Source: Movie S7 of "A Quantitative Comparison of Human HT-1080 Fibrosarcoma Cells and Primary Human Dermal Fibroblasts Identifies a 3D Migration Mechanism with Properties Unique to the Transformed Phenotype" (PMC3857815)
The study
The authors compare migration, shape and adhesion of human HT-1080 fibrosarcoma cells and primary human dermal fibroblasts in 2D and in defined 3D gels ("synthetic ECM").

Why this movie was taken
It is a close-up, high-time-resolution view of one untreated HT-1080 cell in 3D. The gel is 8-arm PEG-norbornene (20,000 MW, 40 mg/mL), with 45% crosslinking by a peptide that matrix metalloproteinases can cut, and 500 µM of the adhesion peptide CRGDS. Gels of this type were made in small wells so that cells could be imaged soon after encapsulation with little drift. Imaging is brightfield, with no fluorescent marker, so grey levels show only optical contrast. Four panels show the same cell at the same time: the three from the left are consecutive focal planes (spacing not given), and the far right is a minimum intensity z-projection. One frame every 15 s; printed clock (h:min:s) runs from 00:00:00 to 01:20:15. Scale bar 25 µm.

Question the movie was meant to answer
How do the outline and surface of the cell body and of any extensions change over time in this 3D gel, and does the cell change position?

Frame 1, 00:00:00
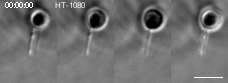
A single HT-1080 fibrosarcoma cell is enclosed in a PEG mesh far finer than the cell itself. It can grip the mesh by binding its integrins to the CRGDS peptide, and it can open space by cutting the protease-sensitive crosslinks with matrix metalloproteinases. In other 3D matrices, such cells extend actin-driven protrusions, adhere and pull with actomyosin. High cortical tension with weak adhesion instead favours a round body that blebs, as cytoplasmic pressure pushes membrane outward where it detaches from the cortex. The movie asks which behaviours shape this cell over 80 minutes, and whether they move it.

At the start the cell body is nearly spherical, about 15 µm across, which fits a contracted cortex and a gel that still confines it on most sides. It is already polarised, though: a straight, slender process about 20 µm long leaves one side, with small thickenings near its base and tip. A fainter parallel line, clearest at a different focal depth, may be a second process, the wall of a channel cut through the gel, or an out-of-focus image of the first. One frame cannot tell whether the process is advancing, anchored or trailing. The body outline shows no distinct bleb yet.

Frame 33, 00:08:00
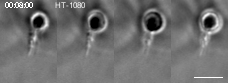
The cell first draws material back out of its process, then starts to refill it from the base. Within two to three minutes the thickening at the tip travels about 5 µm toward the body and ends as a swelling near the base, leaving the distal half as a faint thread. Such rearward transport fits actomyosin pulling on the process or its cortex, though brightfield does not show what moves. By 8 minutes small, irregular swellings roughen the proximal half and have begun to spread outward again. Cytoplasm pressed into the process could inflate small blebs there, or shortening could buckle slack membrane; brightfield cannot separate these from actin-driven ruffles.

The far end of the thread stays in about the same place while the body shifts roughly 2 µm toward it. This favours a process still anchored in the gel, probably through integrins on CRGDS, although a shift this small does not yet establish migration. The body stays round without a distinct bleb, so the liveliest surface is on the process. The parallel lines now flank the swellings, making opposite edges of one process or channel more plausible.

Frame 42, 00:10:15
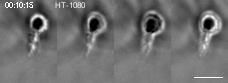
The cell keeps moving toward its process, and the body is beginning to funnel into it. The body advances a further 1 to 1.5 µm in just over two minutes while the far end of the process stays nearly in place. Continued shortening between them strengthens the idea of an anchored process pulling the body, though rear contraction squeezing the body forward would look similar. In the deeper planes the round outline now tapers where it meets the process, as expected if cytoplasm is entering its base; a change in the body's depth could contribute to its mottled interior.

The process roughens further toward its tip. Its outer swelling enlarges by 10 minutes, and a small side spur, visible at about 9 minutes, fades and returns. The body rim also becomes slightly angular, with low bumps that change within tens of seconds. Such turnover fits small blebs or ruffles, but none is resolved well enough to tell them apart, so surface activity is no longer confined to the process.

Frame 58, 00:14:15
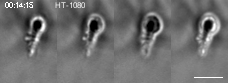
The cell body is now funnelling into its process, so the two form one tapered, teardrop-shaped cell. Its rear edge advances about 2 µm in four minutes while the process tip stays nearly fixed, again fitting an anchored front with contraction behind it; pulling and rear squeezing remain inseparable. By 11:00 the swellings have spread out to the tip, so the distal half that had emptied in the first minutes is filled again. The low bumps on the body rim smooth out within about a minute, and surface activity concentrates along one flank of the process.

The body outline now runs continuously into both parallel lines, so they are most likely opposite edges of one broad process; the "slender" strand described at the start was probably just one edge.

From about 11 minutes, that flank develops a row of small bumps. At 14:15 a side projection about 4 µm long with a rounded end stands there, where only a low bump existed 15 s before. Growth that fast, at 15 µm or more per minute, and the blunt end favour a small bleb driven by pressure, although a rapid actin-driven spike is not excluded. The opposite flank stays comparatively smooth, suggesting local control of cortex or adhesion.

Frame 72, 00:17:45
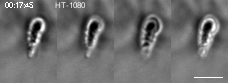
The cell is feeding more of its body into the process. Its dark core, probably cytoplasm, reaches about 5 µm further toward the tip, and the teardrop is becoming a wedge. The rear advances only 1 to 2 µm and the tip makes little net progress, so the cell is mainly redistributing its volume, consistent with rear contraction against an anchored front.

The process is pulsing about once a minute. The side projection is gone by 14:45, back at the same site by 15:30, gone at 16:00, back at 16:30 and absent at 17:15 and 17:45. Between these appearances the process bulges sideways nearer its tip, and the tip itself surges forward by about 2 to 3 µm at 15:00, by less near 16:00 and again by 2 to 3 µm at 16:45, then draws back within 15 to 45 s. Each surge follows a side projection. The cell may therefore be shifting cytoplasm under pressure between the flank and the tip, although brightfield does not measure pressure. Disappearance in all three planes makes a simple focus shift less likely, and such rapid emergence and withdrawal fits small blebs better than lasting actin spikes.

By 17:45 the flank carries only a row of low bumps, and a transverse crease crosses the distal process, perhaps a local constriction or membrane fold.

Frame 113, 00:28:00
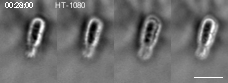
The cell is converting from a wedge into a near-cylinder without travelling. Its rear, which had been advancing 1 to 2 µm every few minutes, moves less than about 1 µm in ten minutes, and the tip gains no more than about 1 µm net. The wide rear shoulder flattens gradually, most clearly after about 24 minutes, while the dark core stretches into a rod. Contraction of the rear cortex, pushing contents forward inside a channel with gel walls, would explain this; easing of the gel around the former process would also fit.

The pulsing of the front continues first. The side projection returns at the same flank site at 18:00, 18:45, 19:45 and 21:00, lasting 15 to 30 s each time, and a rounded bulge swells beside the tip at 18:15. Recurrence at one site while the cell stays in place suggests a local weak spot in the cortex or a gap in the gel. After 21:15 it does not return and the flank smooths out. The transverse crease is gone by 19:30, so it was a passing fold or squeeze.

Surface activity then moves to the tip, which widens sideways into a pale lobe with a ragged, changing edge from about 23 to 24 minutes. Its irregular margin leans toward actin-driven ruffling rather than one smooth bleb, though clustered small blebs remain possible. The lobe spreads but hardly lengthens the cell, perhaps because uncut gel still blocks the way ahead.

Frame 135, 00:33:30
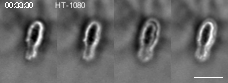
The cell has resumed moving along its channel, and for the first time both ends advance. The rear moves forward about 3 µm in two steps: most of it before about 29:45, then a pause, then roughly 1 µm more after 32:30. The tip gains only 1 to 2 µm, mainly before 31 minutes, so the cell shortens slightly. Stepwise rear movement fits bouts of actomyosin contraction or sudden release of rear adhesions. The small tip advance suggests that the gel ahead is yielding, by proteolysis or deformation, which weakens my suggestion that uncut gel blocks the way.

The rod-like core shortens into an oval, and the body narrows again into a paler front segment, so the near-cylinder was a passing shape. The neck probably marks tighter gel or local cortical contraction. The front lobe stays broad with an uneven edge, while a flank bump near the neck sharpens by 33:30, too small to identify as a bleb or spike.

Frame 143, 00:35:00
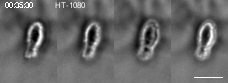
By the printed clock, which reads 00:35:30, the cell has paused again and is reshaping its front rather than travelling. Its rear and tip each shift by about 1 µm or less, the tip if anything slightly backward, so the recent advance of both ends has not continued. The flank bump near the neck weakens within 15 s and is gone by 34:15. That quick loss, without lengthening, suits a small bleb or ruffle better than a stable, adhesive protrusion.

The clearest change is abrupt: between 35:15 and 35:30 a compact dark patch appears just ahead of the neck, strongest in the deepest-numbered third plane but detectable in the others, with a paler band separating it from the main core. The cell may have squeezed cytoplasm through the neck, or its surface may have folded or thickened there, as with the earlier passing crease. Brightfield contrast cannot identify the contents, and a single time point cannot show whether this will last.

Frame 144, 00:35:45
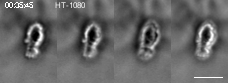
The cell clenches as a whole within 15 s. Its rear advances about 1 µm and its tip draws back by about the same amount, so it shortens from both ends, while the smooth rim of the body turns beaded around the rear and along both flanks. A sudden rise in cortical tension would explain all of these together; release of rear adhesions alone would not pull the tip back. The beads may be slack membrane buckling or many small blebs, which brightfield cannot separate.

A rounded side knob, roughly 3 µm long, appears in the same 15 s just behind the neck, at the site of the earlier flank bump. It is clear in the first two planes and weak in the third, so it is local in depth. Its speed and blunt shape favour a bleb driven by cytoplasmic pressure during the clench, though brightfield cannot exclude a short actin protrusion.

On the opposite flank a notch now separates the body from a more bulbous front lobe. The third-plane dark patch loses its compact form and becomes a thin transverse band. That weakens the idea of a plug of squeezed cytoplasm and favours a fold or constriction, either from a cortical actomyosin band or a tight spot in the gel.

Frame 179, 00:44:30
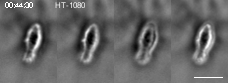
The cell relaxes from its clench and then lengthens at the front. By 37:15 the tip has moved about 3 µm forward, but some 2 µm of this only recovers what the clench withdrew; the rear meanwhile slips back by about 1 µm. The tip then creeps another 1 to 2 µm, passing its earlier limit, while the rear later regains 1 to 1.5 µm, for little net gain over the interval. Rebound at both ends fits a fall in cortical tension, with cytoplasmic pressure refilling the front and actin-driven extension possibly contributing.

The knob is absent at 36:00, returns at 36:15 and is largely withdrawn by 36:45, as expected of a short-lived bleb. The beaded rim, notch and transverse band fade during the same minute, and body and front merge into a smooth spindle. Loss of the band along with the notch supports a temporary cortical constriction over a fixed tight spot in the gel.

The rear narrows to a point as the cell stretches. A small bump returns at about the knob's old site by 40:00, sharpening by 44:30, while the tip margin becomes more ragged and the neck slightly indented. Recurrence there suggests a persistent weak spot in the cortex or a local adhesion; a gap in the gel is equally possible. The slow later advance probably reflects gel yielding or being cut ahead.

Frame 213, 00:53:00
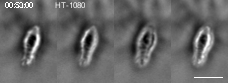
The cell clenches briefly again and moves its rear forward along the channel. The rear barely moves until 48:45, then advances about 2 µm by 49:45. During the first half-minute of that step the tip pulls back by 1 to 2 µm, so the cell again shortens from both ends. This favours a bout of contraction over simple release of rear adhesions, which would not withdraw the front, though adhesions may also let go. The tip recovers by about 50:15 and creeps on, for a gain of 2 to 2.5 µm over the whole interval, while the rear keeps its new position.

The rear step compacts the dark core, and the old flank bump, which had blunted, sharpens into a corner with a notch ahead of it. The corner rounds off by 53:00. It stays nearly fixed in the gel while the rear passes forward, which favours a local adhesion or gel gap over a weak spot carried with the cortex.

The flared front lobe breaks into short, changing prongs and narrows, suggesting actin-driven probing rather than one bleb. Transverse bands appear across the front segment as the clench begins, perhaps membrane folds or cortical constrictions as contents are pushed forward.

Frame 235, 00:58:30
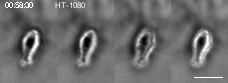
The cell is drawing its rear forward faster than its front creeps, so it shortens again. From about 54:00 the rear advances roughly 3 µm in small increments while the tip gains about 1 µm. This gradual retraction favours sustained cortical contraction or progressive adhesion loss, so brief clenches do not explain every advance. The pointed rear becomes rounded as its contents gather in the body, and the flank's shoulder stays almost fixed in the gel, further supporting a local adhesion or confinement there.

The front keeps probing with little extension. Its prongs join into a flared end by 55:45, become ragged again at 56:45, then leave a rounded knob on one side by 58:30. Ragged stages suggest actin-driven protrusion; the knob could be a bleb or a curled ruffle. A small flank bump at 56:45 is gone by 57:30. The transverse bands also fade, favouring transient folds or constrictions over lasting structures.

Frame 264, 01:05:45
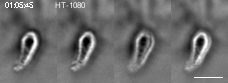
The cell clenches strongly and then re-extends, with a net move along its channel. Its rear advances roughly 2 to 3 µm by 01:01:00, the last 2 µm of it between 01:00:15 and 01:01:00, while the tip pulls back by 1 to 1.5 µm. Both flanks, smooth at 58:30, begin to roughen by about 59:00 and buckle at 01:00:30 to 01:01:00 into rows of rounded bumps about 2 to 3 µm across, deepest on the shouldered flank. As in the two earlier clenches, shortening from both ends points to a cell-wide rise in tension. A contracting cortex could wrinkle surplus membrane or force out many small blebs; brightfield cannot separate the two.

The bumps are nearly gone by 01:02:00, leaving one on the shouldered flank, which disappears by 01:03:15. Transverse bands, clearest in the third plane, strengthen and fade alongside them, supporting transient folds.

As the surface smooths, the rear slips back by 1 to 1.5 µm and then holds, while the front recovers and gains some 4 to 5 µm overall. Extension probably takes up the slack membrane. The front's ragged, flattened foot now turns toward the shouldered side, consistent with actin-driven probing along an easier path. The shoulder itself still stays nearly fixed, again favouring local adhesion or confinement.

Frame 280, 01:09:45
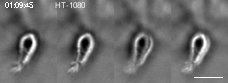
The cell keeps probing with its front while its rear follows slowly, so the whole cell creeps along its bent path. The flattened foot first sharpens, then becomes ragged by about 01:07:45 and spreads into a fan of short, changing prongs, reaching about 3 µm further toward the shouldered side. Fine, branching prongs fit actin-driven protrusion better than a smooth, pressure-inflated bleb, strengthening the idea of directed probing.

Behind the fan, the cell narrows into a neck, clearest in the first two planes from about 01:08:30. A local cortical constriction or a tight opening in the gel could both produce it. The rear advances only 1 to 1.5 µm, gradually, and the dark core stays behind the neck: the thin front has advanced without an obvious transfer of the bulk of the body.

The body flanks stay largely smooth, so the earlier cell-wide wrinkling has not returned. The shoulder rounds and bulges outward by about 1 µm, making it less rigidly fixed than earlier notes suggested.

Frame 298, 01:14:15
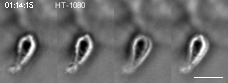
The cell is shifting its bulk forward while its rear lags, probably because part of the rear is still held by the gel. The dark core moves about 2 to 3 µm toward the neck and lengthens, whereas the rear edge advances only about 1 to 1.5 µm, mostly after 01:13:00. The rounded rear sharpens gradually from about 01:12:00 into an off-centre point on the flank opposite the shoulder, and the core draws away from it. A pointed rear fits residual integrin adhesion resisting contraction, though uneven cortical tension or a corner in the channel could give the same shape.

At the front, the fan of prongs contracts into a blunter, knobbly foot that gains only about 1 to 2 µm sideways along the bent path. The probing continues, with shorter prongs. The flank opposite the shoulder now tapers more smoothly into the foot, so the neck is less abrupt. With the core approaching, the neck may be opening for the bulk to follow, but the core has not passed through.

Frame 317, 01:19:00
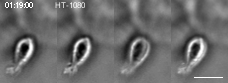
The cell keeps probing with its front while its rear, slow at first, speeds up. The rear edge creeps 1 to 1.5 µm in the three minutes to 01:17:15, then gains nearly 2 µm by 01:19:00. Its off-centre point blunts but remains, so contraction has probably overcome some of the rear hold without fully releasing it; adhesion and confinement remain inseparable. The dark core advances with the rear by about 3 µm, yet still has not passed the neck.

The blunt foot spreads again into short, changing prongs, and a small projection appears beside the neck on the shouldered side from about 01:16:30 and persists. This irregular branching still favours actin-driven probing. The shouldered flank bulges as the neck behind the foot becomes more distinct, so my suggestion that the neck was opening is weakened. Foot and body also shift about 2 µm sideways, but blurred background structures shift too, so some of that may be drift or gel deformation.

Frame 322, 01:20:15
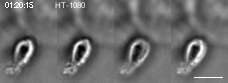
The cell ends the movie still contracting from behind. Its rear edge gains about 1 to 1.5 µm over 75 s while the foot's tip stays nearly in place, so the cell shortens slightly. The off-centre rear point blunts further as the rear advances in small increments, which suggests that the rear hold is yielding gradually. The dark core moves forward by a similar distance and sends darker patches toward the neck, but the bulk has still not passed through.

The foot rounds into a more compact, mottled cluster, so probing continues without net extension. Just behind it, the flank opposite the shoulder turns beaded and steps inward at the neck, probably slack surface folding as the cell shortens, although small blebs would look similar.

Across the movie, this cell moves along its channel by roughly 25 µm. Three brief whole-cell clenches, at about 35:45, 49:15 and 01:00:45, shorten it from both ends and are each followed by recovery and extension of the front; slower rear retraction and front creep fill the time between. The front is mostly ragged and actin-like in the second half, while the flanks and, early on, the tip show short-lived, bleb-like bumps. Brightfield alone cannot show how much migration depends on adhesion, contractility or proteolysis.

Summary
This cell moves through its gel by alternating contraction and front protrusion, probably actomyosin gripping CRGDS through integrins. Whether protease-cut crosslinks made way for it cannot be seen. At 00:00 it has a round body and a process about 20 µm long. The process partly empties toward the body in the first minutes, then refills, and by 17:45 the body has funnelled into it, making a wedge. Between 14:15 and 21:00 a side projection appears seven times at one flank site, every 45 to 90 s, while the tip surges and withdraws. By 35:45 the rear has advanced about 12 µm but the tip only about 3 µm, so the first half is mostly shortening towards a front that makes little headway.

Three whole-cell clenches follow, at about 35:45, 49:15 and 01:00:45. In each, the rear jumps forward by 1 to 2 µm within about a minute while the tip pulls back by 1 to 2 µm; the surface buckles all round in the first and third. Each relaxes within one to two minutes and the front then extends past its earlier limit. After about 01:01 the front turns sideways, and by 01:20:15 a ragged foot leads a compact body. Rear and tip each end about 25 µm from their starts.

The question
The movie answers clearly for position and overall shape, and partly for surface dynamics. The cell relocates by more than its own body diameter. Small background shifts leave the exact distance uncertain, but are too small to explain it (compare 00:00, 35:45 and 01:20:15). Its outline passes from sphere with process (00:00) to wedge (17:45), necked body (35:45), bent smooth-flanked teardrop (01:05:45) and body with ragged foot (01:20:15). The body surface alternates between smooth and bumpy; single projections can rise within 15 s and last 15 to 30 s, and bumpy spells last up to minutes. The extension thickens, flares and breaks into changing prongs. Brightfield cannot firmly separate blebs, ruffles and folds.

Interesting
1. Clench, relax, extend. Both ends draw in together, so release of rear adhesions alone cannot explain the rear steps, and a cell-wide rise in cortical tension is the simplest reading. In other cells, actomyosin contraction raises hydrostatic pressure that drives blebs and blunt protrusions (PMC6158345). Three bouts in one cell are few, and the timing does not prove that the clench causes the extension. Tests: image myosin and membrane together, inhibit myosin partway, or trigger Rho locally.

2. Bumps recur at one flank site (14:15 to 21:00, and again nearby from 33:30), and a shoulder stays nearly fixed while the rear passes forward, though it bulges by 01:09:45. This could be a local adhesion, a gel gap or a weak cortex. I am confident of the recurrence and unsure of the cause. Tests: image paxillin, actin and membrane markers together, and vary the CRGDS dose.

3. The initial process foreshadows the body's route for about the first half, before the front turns. It may be an anchor or may have opened a path; the mechanism is a guess. Tests: fluorogenic protease substrate, bead tracking of gel strain, protease inhibition, or laser cutting of the process.

4. The dark core stays behind the neck while the foot probes ahead (01:09:45–01:20:15). If it contains the nucleus, nuclear passage may limit speed; in simulations of confined migration, nuclear stiffness limits movement more than matrix rigidity (PMC7480866). Confidence is low, because brightfield does not identify the core. Tests: label DNA, soften the nucleus by lowering lamin A, and vary crosslinking.

